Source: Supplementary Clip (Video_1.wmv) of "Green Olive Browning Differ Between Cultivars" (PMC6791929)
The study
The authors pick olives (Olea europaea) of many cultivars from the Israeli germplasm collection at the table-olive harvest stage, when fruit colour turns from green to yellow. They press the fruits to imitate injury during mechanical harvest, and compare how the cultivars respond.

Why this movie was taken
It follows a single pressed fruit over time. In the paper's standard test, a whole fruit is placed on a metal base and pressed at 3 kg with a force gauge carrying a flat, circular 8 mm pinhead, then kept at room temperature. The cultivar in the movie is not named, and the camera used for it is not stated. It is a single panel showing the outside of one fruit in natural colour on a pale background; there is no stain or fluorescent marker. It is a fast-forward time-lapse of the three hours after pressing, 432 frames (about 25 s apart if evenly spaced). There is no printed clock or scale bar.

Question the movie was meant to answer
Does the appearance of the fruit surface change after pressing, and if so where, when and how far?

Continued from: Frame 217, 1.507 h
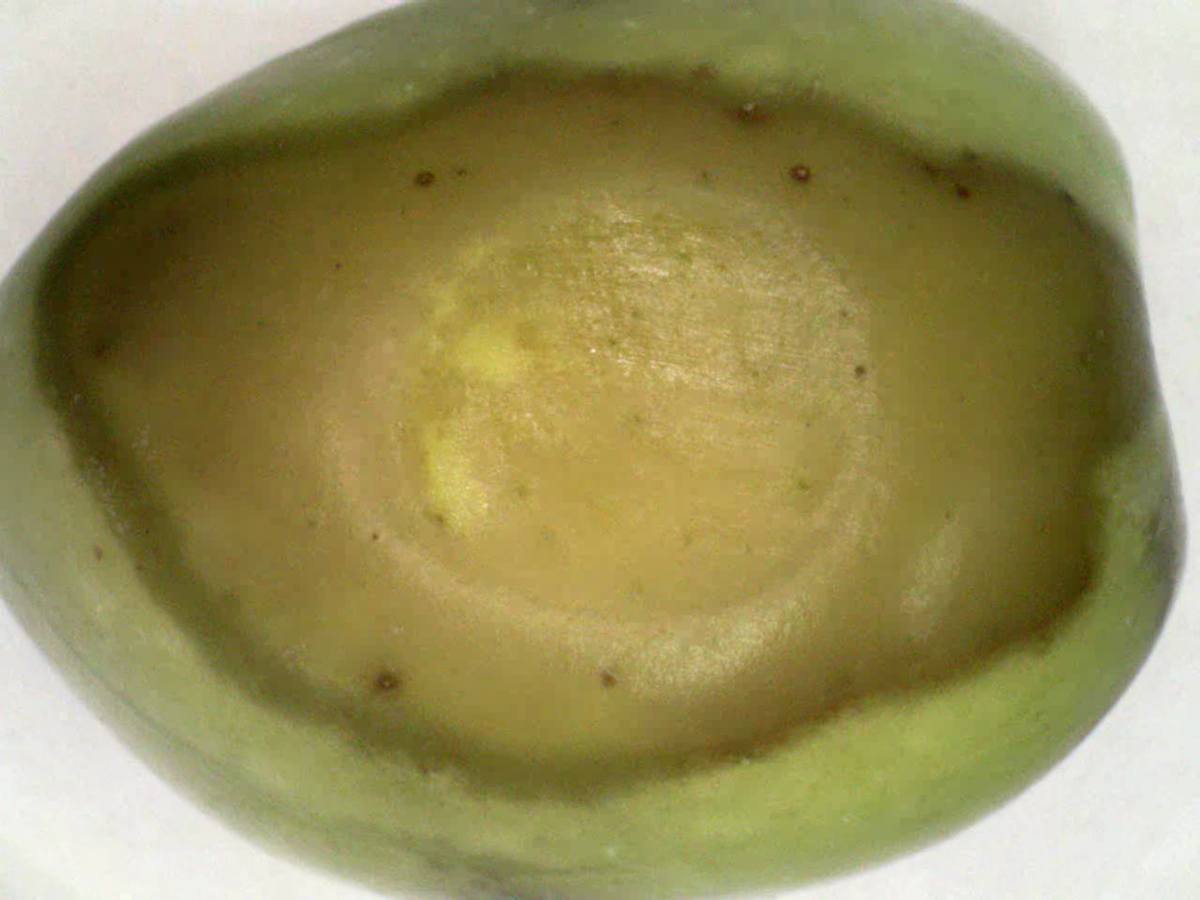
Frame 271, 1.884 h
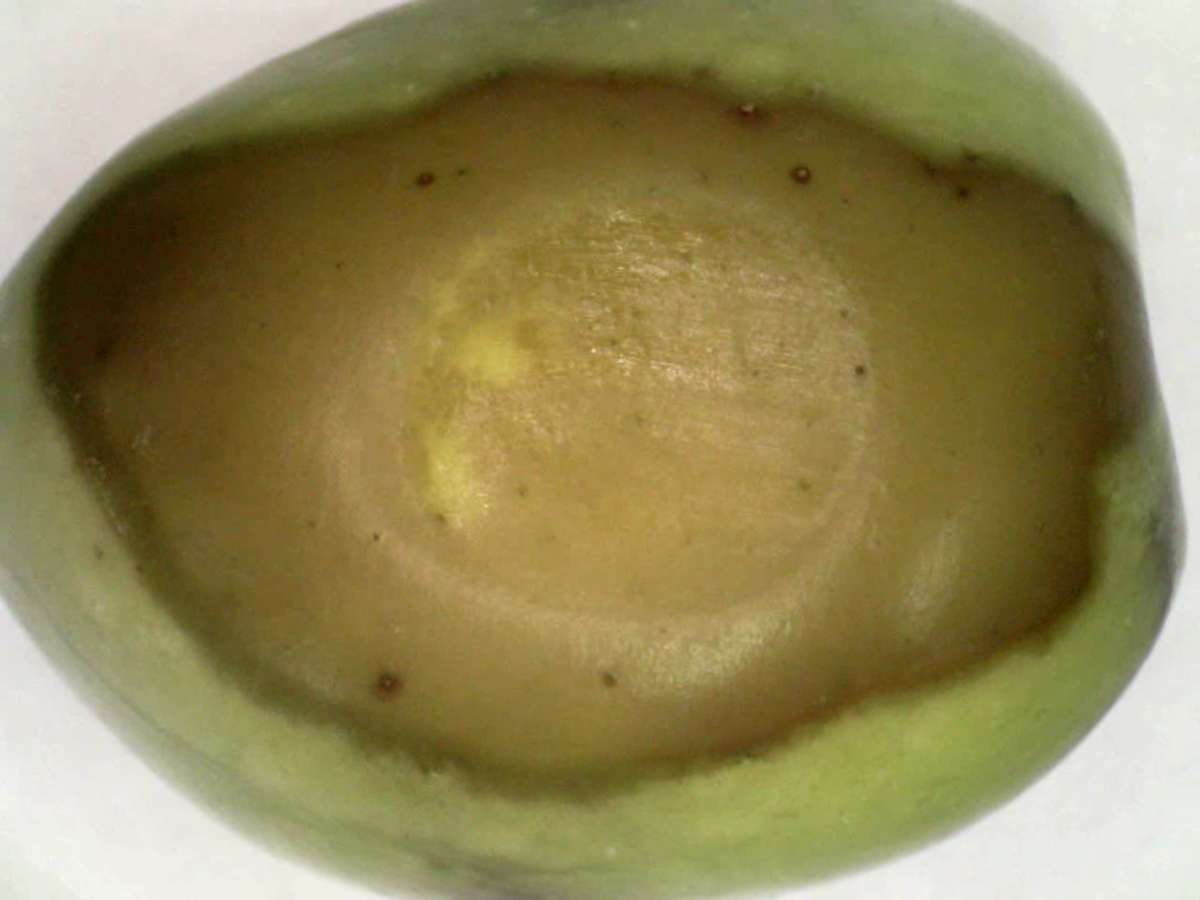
The olive's slower tissue is now crossing from olive to brown, so nearly all of the bruise has lost its green cast: the clearly greenish share falls from over a third to about a twentieth in about 23 minutes. The imprint loses more of its yellow and turns tan, the lower shoulder darkens faster than the imprint, and the narrower end deepens to dark brown. The differences in darkness do not even out, however. The change is gradual, with no sudden step, as expected if pigment accumulates from cells broken at pressing while oxygen slowly reaches them. The broader end still keeps an olive cast, so oxidation or chlorophyll breakdown probably lags there.

Browned flesh now reaches closer to the bruise's edge, and the dark olive rim looks narrower along the upper and lower shoulders near the narrower end. This supports the idea that the rim was damaged, chlorophyll-holding tissue that browns late. The outer boundary and notch still hold, so the browning advances within the bruise and not into the flank.

The two main yellow islands persist, although they dull a little and the fainter yellow fringe above them dulls too. Whatever protects them, surviving cells or scarce oxygen, is very local.

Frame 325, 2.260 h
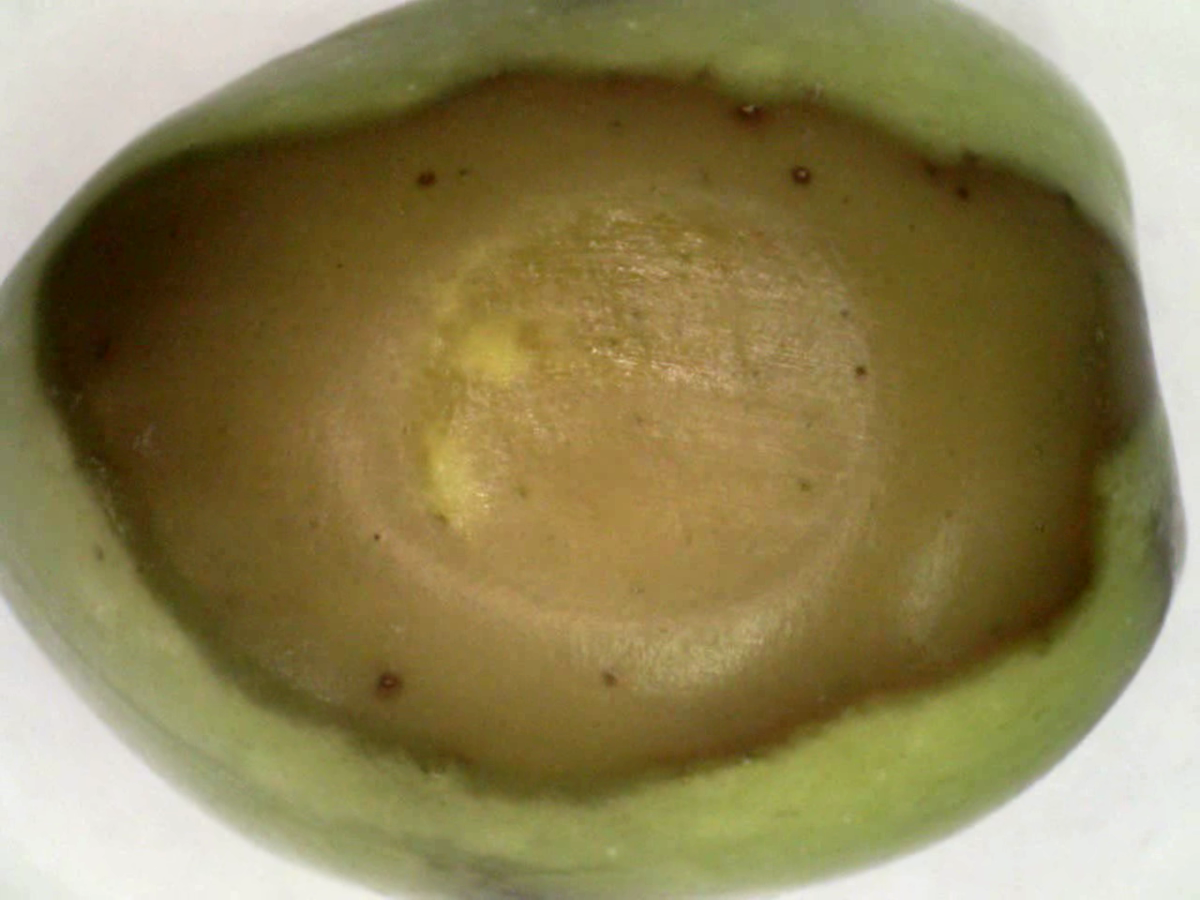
The olive's browning is slowing: over about 23 minutes most of the bruise darkens by only about half to two thirds as much as in the interval before. The slowing is strongest at the narrower end and milder in the imprint, and the broader end, though still the least brown, loses the last of its net green. Readily oxidised phenolics may be running down, or the enzymes may be losing activity, as catechol-type substrates are known to inactivate polyphenol oxidase from potato (PMC8535698). Limited oxygen would also slow the reaction, and an already dark surface hides further pigment, most of all at the narrower end.

The yellow islands at the imprint's edge keep dulling at almost the pace of the imprint around them, and their yellow margins contract a little, though their cores persist. Their protection is therefore partial. This gradual loss fits poorly oxygenated flesh catching up, but pigment diffusing in or late death of surviving cells would look similar.

The outer boundary and notch still hold against green flank, so more than two hours after pressing the injury shows no visible outward spread.

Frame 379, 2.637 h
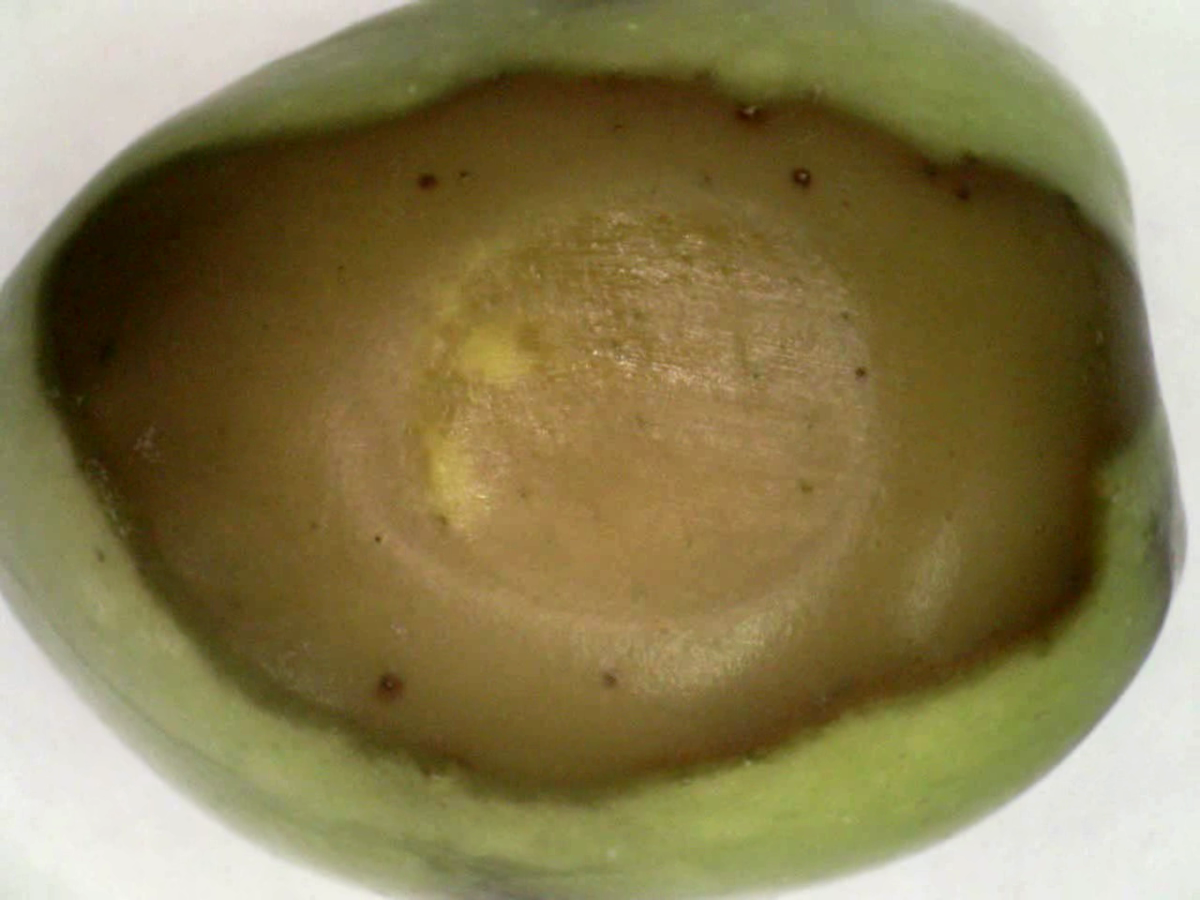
The olive is still oxidising its bruised flesh across its whole extent, at nearly the same slow pace as in the previous 23 minutes. The imprint, the flesh around it, the broader end and the narrower end all lose similar, small amounts of brightness, while the adjoining flank barely changes, so a drop in exposure does not explain it. Quinones are probably still polymerising into larger, darker pigments throughout, so phenolics and active enzyme cannot yet be exhausted.

The narrower end goes from deep brown toward blackish brown. Relative to the little light it still returns, its loss is the largest, which could mean more broken cells or better oxygen supply; but this curved end was the most shaded part from the start, and so near black the surface is a poor measure of pigment.

The yellow islands lose brightness about as much as the imprint but keep their cores, so their protection, whether surviving cells or scarce oxygen, is not fully lost. The outer boundary and notch hold, which again supports limits set at pressing, with no visible spread of death into the flank.

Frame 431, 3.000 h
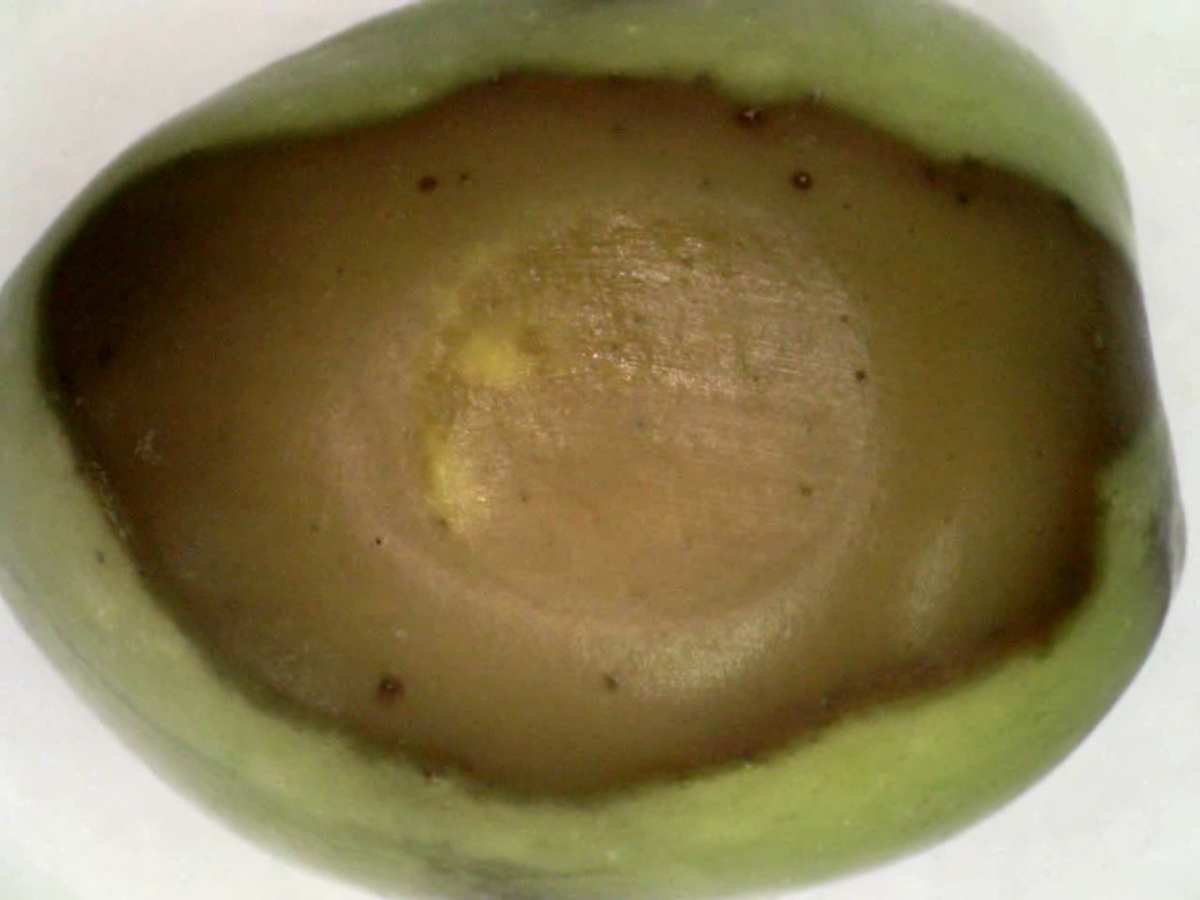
The olive is still forming pigment three hours after pressing, but only slowly. The imprint, the broader end and the narrower end all darken by a further small, similar step, slightly less than in the interval before. At the blackish narrower end this general darkening makes the darkest zone reach slightly farther toward the imprint. The reaction has therefore slowed without visibly finishing, probably because phenolics, active enzyme or oxygen now limit it.

The yellow islands dull with the rest but keep their cores, so surviving cells and oxygen-starved flesh both remain possible. The imprint's outline also persists, which suggests that crushed cells lost turgor and the flesh did not fully spring back.

The bruise's outer boundary and notch still hold against green flank. Over the whole movie, browning filled an area roughly twice as long as the imprint, within limits faintly visible from the first frame. That fits cells broken at pressing and oxidising at different speeds, although the surface cannot show how deep the damage goes.

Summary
Intact olive flesh is known to keep phenolics in vacuoles, apart from β-glucosidase and oxidising enzymes (PMC5682033, PMC10525835). Pressing probably broke this separation in the mesocarp, letting enzymes and oxygen turn phenolics into quinones and then brown polymers; no enzyme or product is seen directly here.

At 0 h the fruit was green and imprinted, with no distinct brown patch, but a faintly darker zone with an irregular edge already surrounded the imprint. By 0.38 h a dull olive-brown band had strengthened along the inside of that edge, and probable lenticels were browning. From about 0.4 h to 1.13 h the flesh inside the band and the imprint itself lost their green and turned tan at similar rates. By 1.88 h almost all of the bruise had gone from greenish to tan or brown and the olive rim was narrowing. Darkening then slowed everywhere but continued to 3.00 h; the narrower end, the most shaded part from the start, ended blackish brown.

The outer boundary and its notch held from the first frame to the last, and the flank stayed green. This fits damage whose limits were set at or soon after pressing, with pigment developing at different speeds inside it. Pheophytin formation may have contributed.

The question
Yes. The movie clearly answers where and when this fruit's surface changed, and partly answers how far. The edge of the changed area is faint at 0 h and marked by a sharper band at 0.38 h. Tan covers most of the pressed flesh at 1.13 h and tan to brown nearly all of it at 1.88 h; from then to 3.00 h imprint, shoulders and both ends keep darkening by similar, shrinking steps. The final bruise is roughly twice as long as the imprint and covers about three times its area, across most of the exposed face, but does not enter the adjoining green flank.

Depth, the hidden side and the chemistry remain unknown, as does any later change. Without an unpressed control or a second cultivar, the movie cannot show how typical this response is.

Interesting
1. Yellow islands at the imprint's edge resisted browning, standing out by 1.13 h and keeping their cores at 3.00 h, although they dulled slowly throughout. Their persistence is certain, the cause is not: cells may have survived, or oxygen may be scarce. Viability staining of sections and oxygen microsensors would separate these.

2. The bruise edge was drawn before browning, as a dark olive zone; flesh behind it browned first, and the rim then narrowed and browned late. Fluid-soaked tissue still holding chlorophyll is a moderately likely explanation, though shading contributes. Sectioning the rim at several times, with pigment extraction and membrane-leakage assays, would test it. Pressing fruit in nitrogen and then admitting air would show whether oxygen sets the timing.

3. Some specks, probably lenticels, browned before the surrounding skin, within the first 0.38 h, while others in the imprint stayed greenish. They could admit oxygen or be weak points that tore. The early browning is fairly clear, the mechanism speculative. Sealing individual specks before pressing, and examining others by microscopy for tears, would test both ideas.

